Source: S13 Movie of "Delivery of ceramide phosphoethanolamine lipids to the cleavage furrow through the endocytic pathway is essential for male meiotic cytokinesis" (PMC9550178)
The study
The authors ask what CPE, the fly analogue of sphingomyelin, does in the testis, especially during cytokinesis of meiotic spermatocytes, using mutants, lipid analysis, live imaging and electron microscopy.

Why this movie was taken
It is the wild-type (w1118) control for similar movies of spermatocytes with altered Rab GTPases. Cysts of spermatocytes were released from dissected testes into insect culture medium, treated with PlyA2-mCherry, a recombinant mushroom-derived protein that binds CPE, washed, and filmed live on a spinning disk confocal microscope to capture meiotic division. The single colour (orange) is taken to be PlyA2-mCherry; there is no separate marker for DNA, spindle or contractile ring. One panel, shown in a 3D viewer with a box and grid. The methods give z-stacks of about 80 slices, 0.5 µm apart, every 2 min; the printed clock runs from 0 to about 1 h 48 min over 55 frames. Scale bar 5 µm.

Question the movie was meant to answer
Where is the CPE probe in wild-type spermatocytes as they divide, and does its distribution change over time?

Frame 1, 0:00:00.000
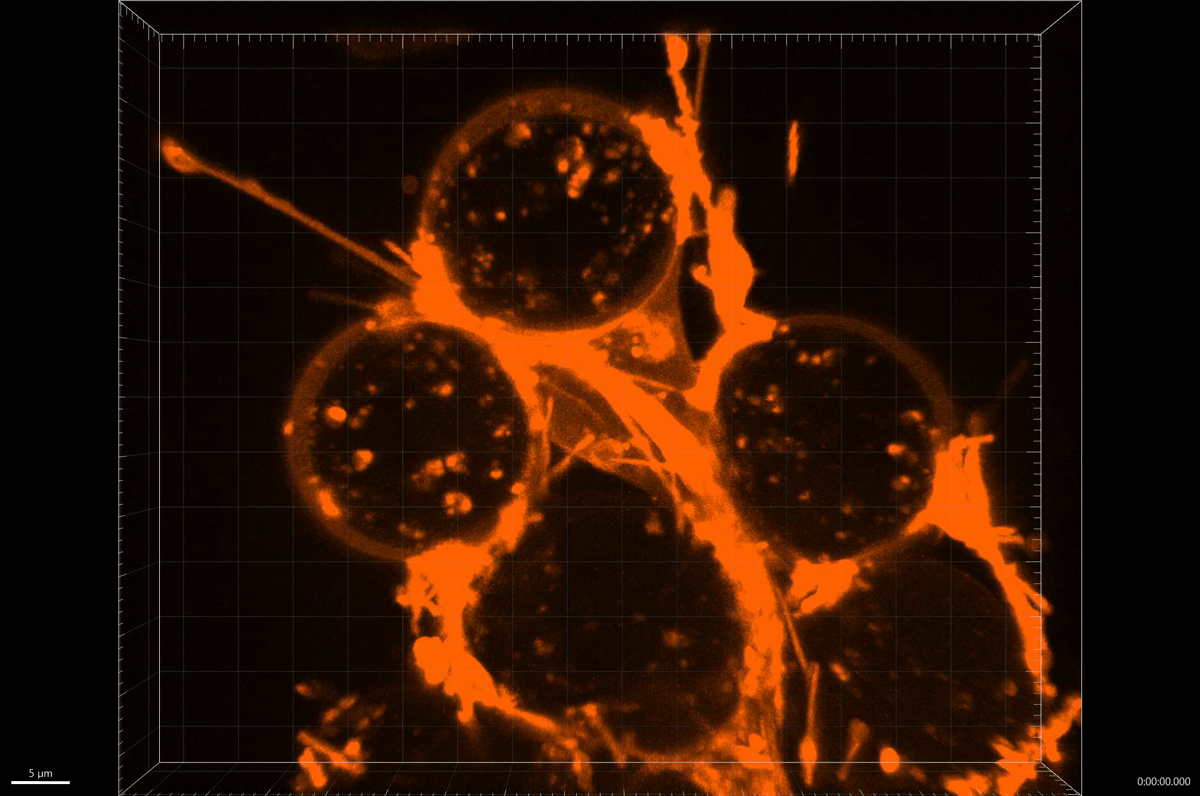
These are Drosophila male germ cells, most likely primary spermatocytes before the first meiotic division: round, about 20 µm across, with no furrow. In the testis, sixteen sister spermatocytes share a cyst wrapped by two somatic cyst cells. They divide roughly synchronously, and because cytokinesis is incomplete, ring canals keep the daughters connected. Each division has to add surface membrane as the contractile ring pulls in the cleavage furrow, and earlier work shows that Rab11-dependent endosomal traffic helps supply it. The experiment asks where CPE sits during this process.

PlyA2-mCherry was added from outside, so it should bind CPE exposed on the outer leaflet. It outlines the plasma membrane as a thin rim, while the many puncta inside the cells, some of them ring-like vesicles, suggest that bound membrane has already been endocytosed, probably into endosomes. The dark cell interiors show that little probe is free in the cytoplasm.

Labelling is strongest where cells meet, in thick sheets, fine finger-like processes and one long thread. These may be folded spermatocyte membrane, cyst-cell remnants or both; stacked membranes alone would brighten them. The two lower cells have fewer, fainter puncta, perhaps from less uptake or a different depth. Without a DNA or spindle marker, the exact meiotic stage remains uncertain.

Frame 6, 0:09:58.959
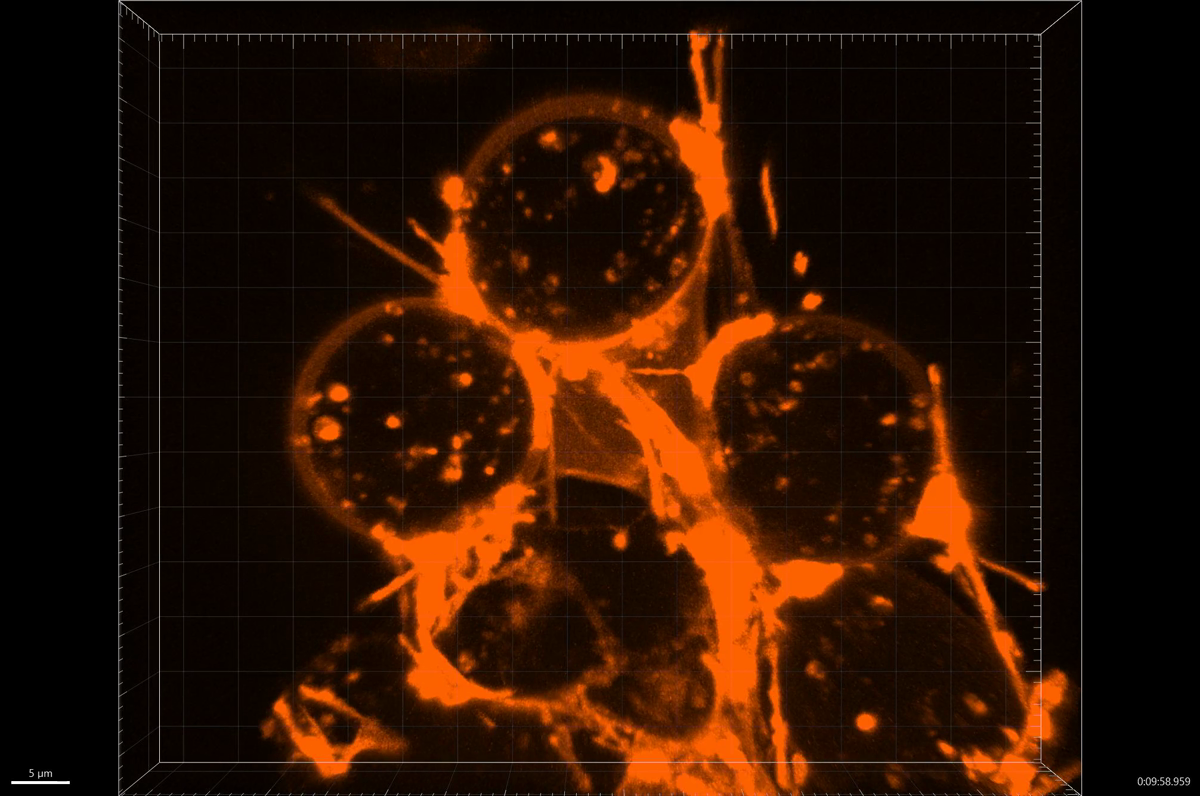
The three upper spermatocytes are still round and unfurrowed, so they have not begun cytokinesis. PlyA2-mCherry stays on their rims and in internal puncta, with no polarised accumulation. The puncta rearrange between time points, and the top cell's ring-like cluster becomes more compact, which would fit endosomes moving and fusing, although 2-min sampling cannot show fusion directly.

The lower central cell changes most. Diffuse signal appears inside its outline at about 6–8 min, then resolves into curved boundaries around a smaller rounded compartment. This may be new membrane partitioning a dividing cell, but no ingressing furrow was visible beforehand, and a neighbour moving into view would look similar.

The CPE-rich material between cells is also dynamic: the long thread shortens within 2 min, and the thick strand between the top and right cells thins until only faint sheets remain. Retraction or loss of tension could explain both.

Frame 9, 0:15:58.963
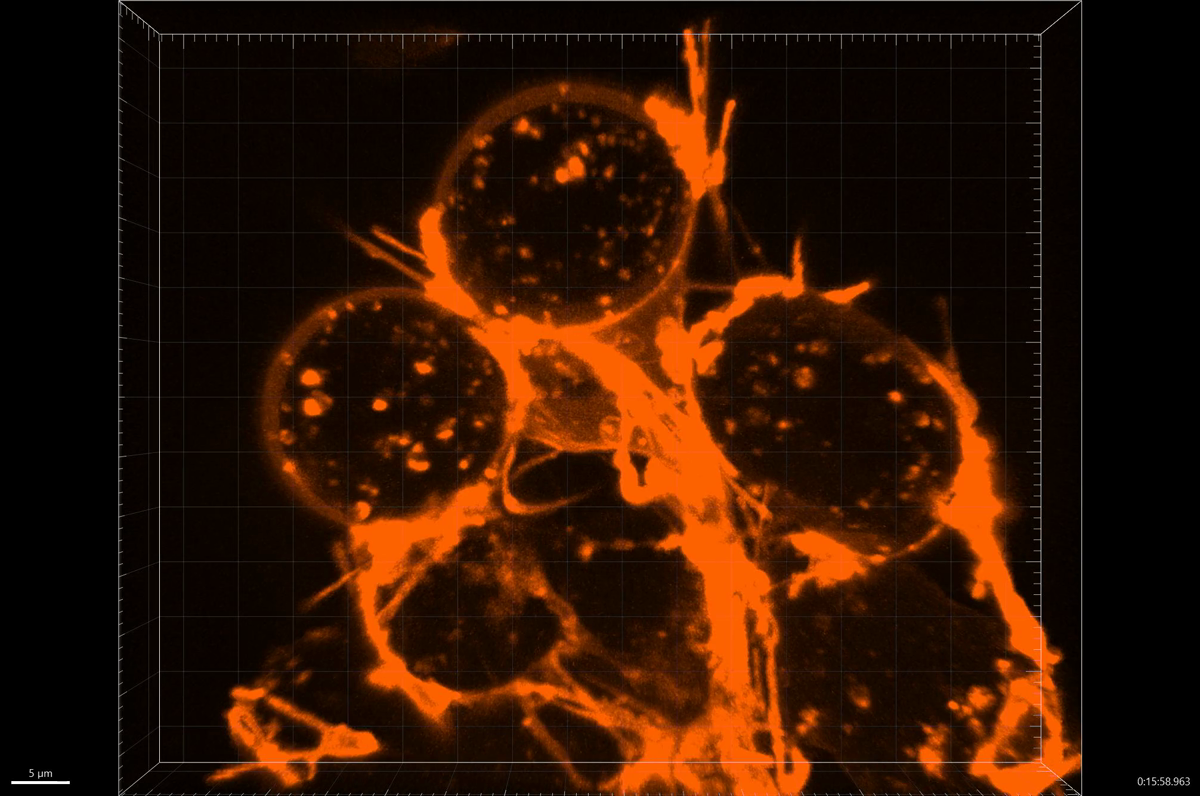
The right spermatocyte has probably begun elongating for division: it stays nearly round until about 12 min, then by 14 min lengthens by roughly 3 µm into an oval and holds that shape. Fly spermatocytes are known to elongate in anaphase as the spindle lengthens, shortly before furrowing. No furrow is visible yet, and pulling by the CPE-rich strands on its flanks could also deform it. PlyA2-mCherry shows no enrichment at its equator, and its puncta remain scattered. The top and left cells stay round, so the three upper cells are not in step.

In the lower central cell, the inner boundaries persist and sharpen without an ingressing furrow. This makes a brief fluctuation unlikely, but still does not separate new membrane from an overlapping neighbour.

Between the cells, the thin processes bend into loops by 16 min and ring-like vesicles appear in the membrane sheet. This suggests flexible, slack membrane, perhaps cyst-cell remnants, being remodelled.

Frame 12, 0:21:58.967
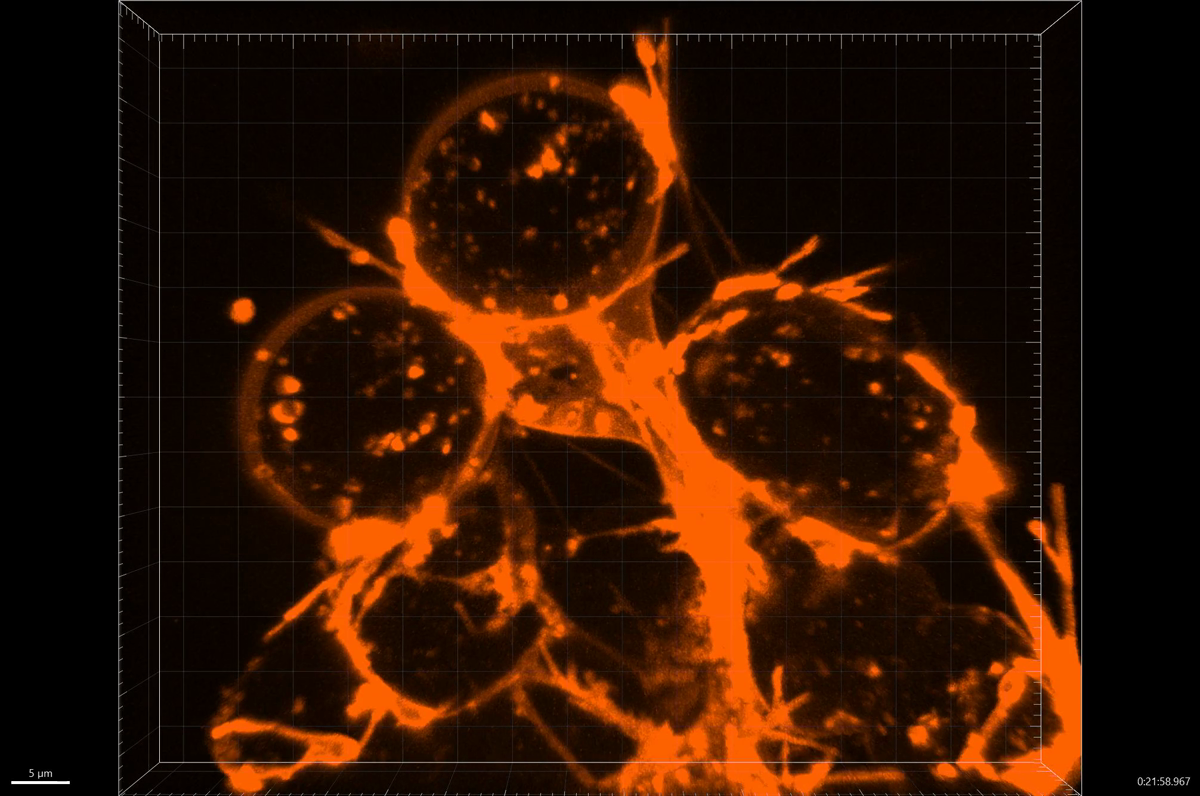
The lower-right cell is probably the first here to show a clear furrow. Its free edge, nearly straight at 16 min, bends inward by 20 min and carries a distinct notch at 22 min, with no boundary crossing the cell yet. Ingression of a cleavage furrow fits best, though two overlapping cells drifting apart could look similar.

The right spermatocyte is still oval and unfurrowed at 22 min, at least 8 min after it lengthened. Earlier work timed furrow onset at about 7 min after anaphase elongation begins (PMC4631508), so part of this lengthening may be deformation by the attached CPE-rich strands. PlyA2-mCherry shows no equatorial band, and the top and left cells remain round.

Their endocytosed probe keeps reorganising: the top cell's central cluster stretches and branches, and in the left cell a ring-like vesicle becomes clear at the periphery while nearby puncta form a loose row. This fits endosomes clustering, perhaps along microtubules, though neither fusion nor tracks are resolved.

In the lower central cell, a second, smaller rounded outline containing puncta appears above the first by 20 min. This could be a further membrane partition, but overlapping cells or a bleb seem likelier.

Between the cells, the loops straighten or disappear by 20 min and the sheet's free edge becomes smooth and concave, so slackness was temporary and the sheet is probably under tension.

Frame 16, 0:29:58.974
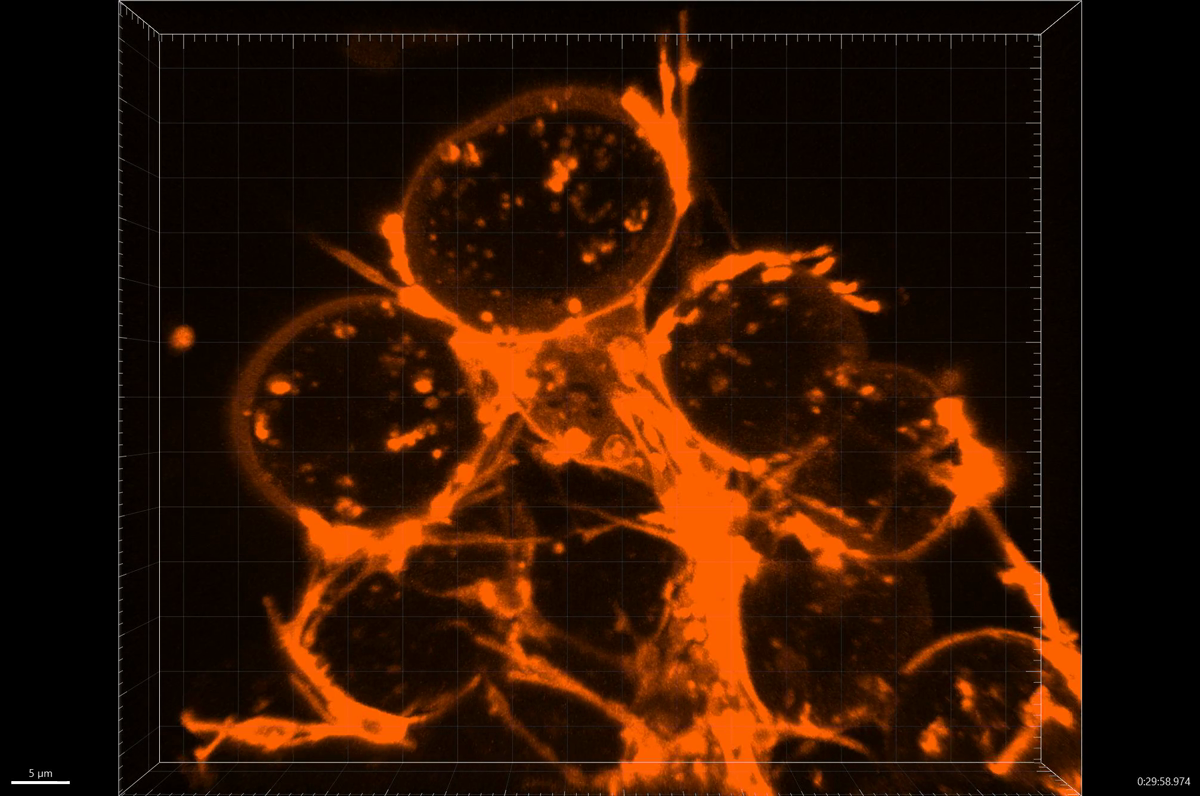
The right spermatocyte is now in cytokinesis. Its outline is still a smooth oval at 24 min, a notch appears on its free side by 26 min, and by 30 min a deep cleft separates two rounded lobes. An actomyosin ring is presumably constricting the equator, although it is unlabelled and the far side is obscured by CPE-rich strands. The notch comes about 12 min after the cell first became oval, longer than the roughly 7 min reported (PMC4631508), so either anaphase was slow or the strands stretched the cell before anaphase began.

Both lobes inherit PlyA2-mCherry puncta, and a group gathers beside the cleft by 28–30 min, while the new furrow membrane is only faintly labelled. Endosomes may be bringing CPE-containing membrane to the growing furrow, but transport along spindle microtubules or crowding at the narrowing waist would look similar, and fusion is not resolved.

The lower-right cell is slightly ahead. Its notch deepens, a boundary separates two rounded compartments by 28 min, and both contain puncta, so this is most likely another cytokinesis rather than cells shifting into view. The top cell becomes slightly oval by 30 min, perhaps starting to elongate; the left stays round.

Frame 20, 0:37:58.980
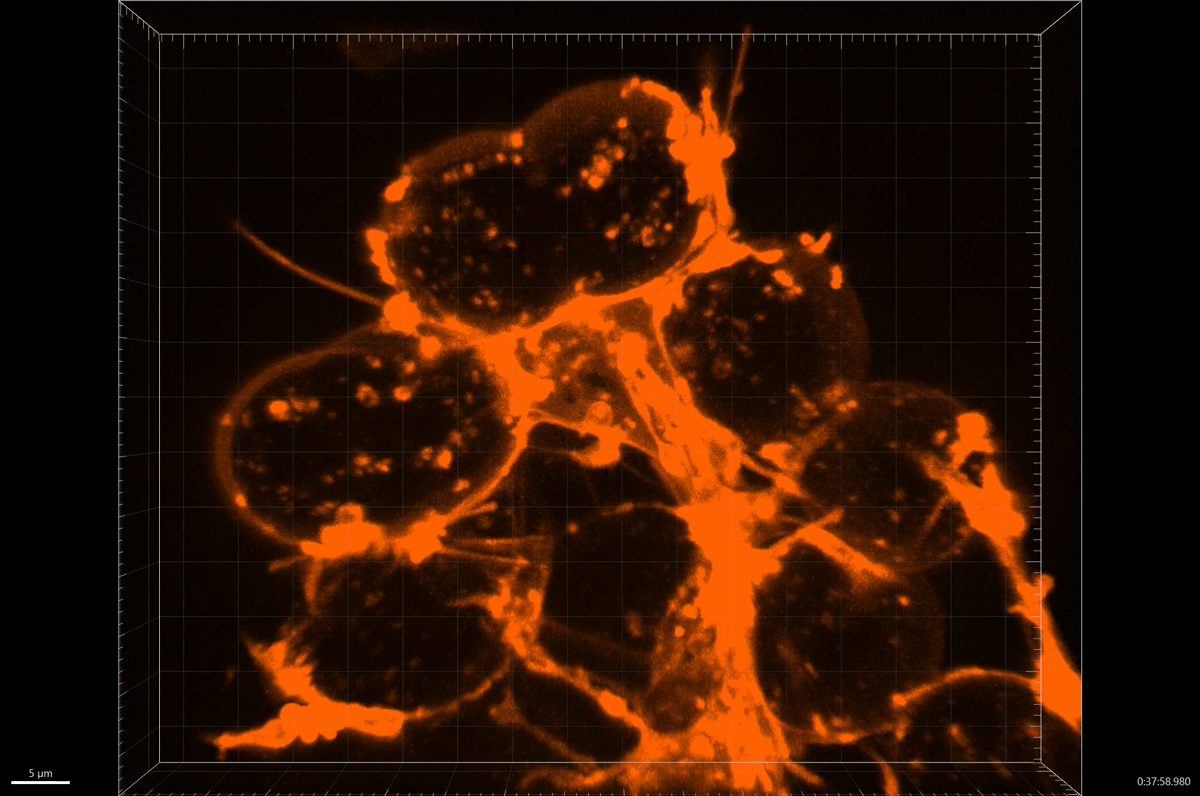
Cytokinesis now begins in the top spermatocyte. From its slightly oval shape at 30 min, it lengthens by about 5 µm, its free side flattens by 32 min, and a notch is clear by 34 min and deepens slowly to 38 min. The opposite side, against the CPE-rich sheet, shows little ingression. The left cell follows, turning oval at 34–38 min, probably in anaphase. Right, top and left are thus staggered by several minutes, as in a loosely synchronous cyst. Because the top cell goes from oval to notch within 2–4 min, the right cell's lengthening at 14 min may not have been all anaphase.

PlyA2-mCherry puncta in the top cell gather in the two future halves, leaving a sparse midzone, perhaps because the spindle excludes them. One bright punctum persists at the notch and others line the nearby cortex, which would fit endosomes supplying the furrow, although surface material could look similar. The left cell's puncta form rows along its long axis, perhaps following microtubules.

The right cell's two daughters stay apposed and rounded, with puncta still beside the cleft.

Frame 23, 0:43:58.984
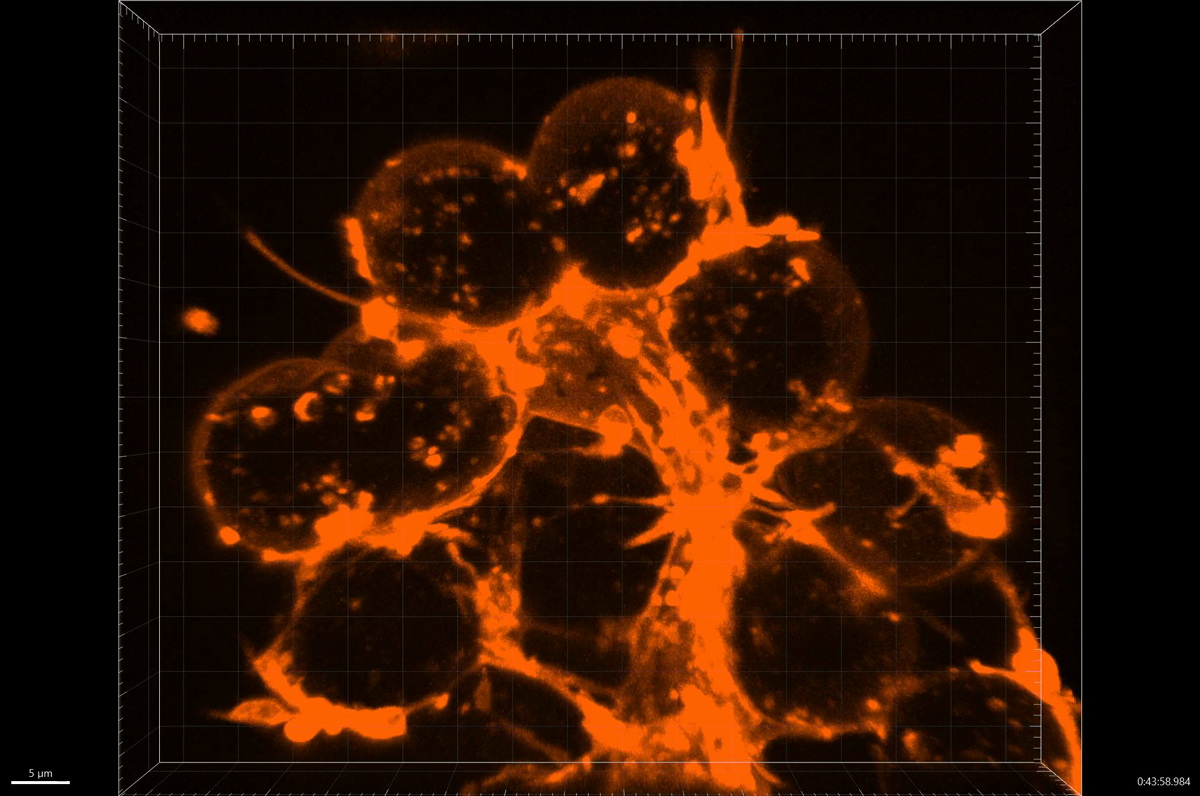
The top spermatocyte moves through the main phase of furrow ingression as the left one begins to furrow. The top cell's notch deepens only slightly by 40 min, then becomes a deep cleft with two rounded lobes by 42 min. The side against the CPE-rich sheet now ingresses too, and PlyA2-mCherry-bright material fills that cleft as a peak. Constriction from both sides fits an actomyosin ring, but the bright peak is probably adjoining sheet drawn in or filling the gap, so it is not evidence of CPE insertion into the furrow. Puncta stay in both future daughters and one remains at the free-side notch, while the furrow membrane itself stays faint.

The left cell lengthens by about 2 µm more, and its upper rim turns shallowly concave by 42 min and forms a distinct two-lobed cusp at 44 min. The furrow thus starts 6–8 min after the cell became clearly oval, close to the interval published for fly spermatocytes (PMC4631508). Its puncta include larger, crescent- or ring-like forms, consistent with endosomes clustering or fusing.

Beside the right cell's lower daughter, a thick strand separates from its bright mass by 44 min, and the mass becomes more compact. Release of tension is likely, perhaps in cyst-cell remnants.

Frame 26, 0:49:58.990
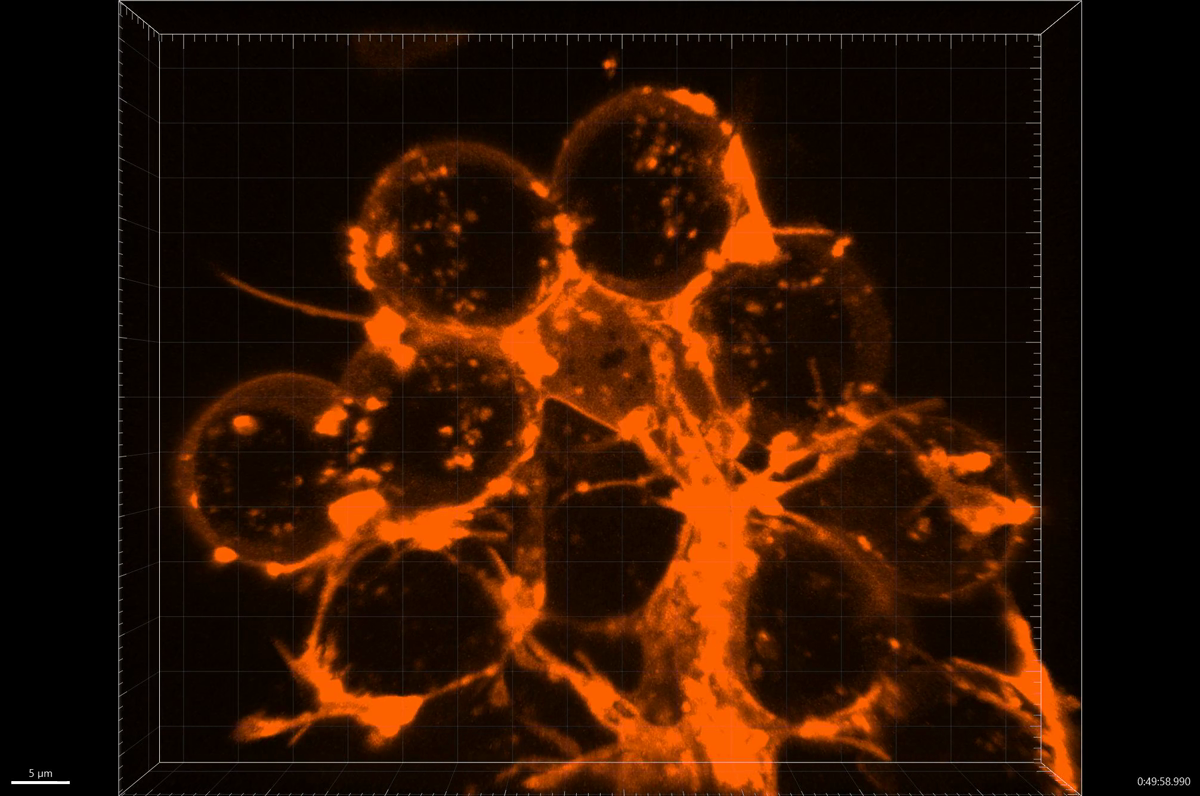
The left spermatocyte now carries its furrow through most of ingression. The cell is still a shallow-notched oval at 46 min, the cleft deepens by 48 min, and two rounded lobes are distinct by 50 min. PlyA2-mCherry-bright bodies that had been more spread out now form an irregular column across the division plane, with a large mass at its lower edge that may partly be external material.

The top spermatocyte's daughters round up and their junction narrows. Puncta gather beside the cleft at 46 min, then line the junction as a chain by 48–50 min. Splitting one sphere into two equal ones needs about 26% more surface, and spermatocytes have been measured to gain that much (PMC4631508), so CPE-containing endosomes arriving here could be supplying membrane. In the study's companion movie with EYFP-Rab11, PlyA2-mCherry puncta gather at furrows in the same way and many carry Rab11, which makes recycling endosomes the likeliest identity here too. Crowding, spindle transport or squeezed surface material could still contribute, and fusion is unresolved. Whether the junction is already a stable ring canal cannot be seen.

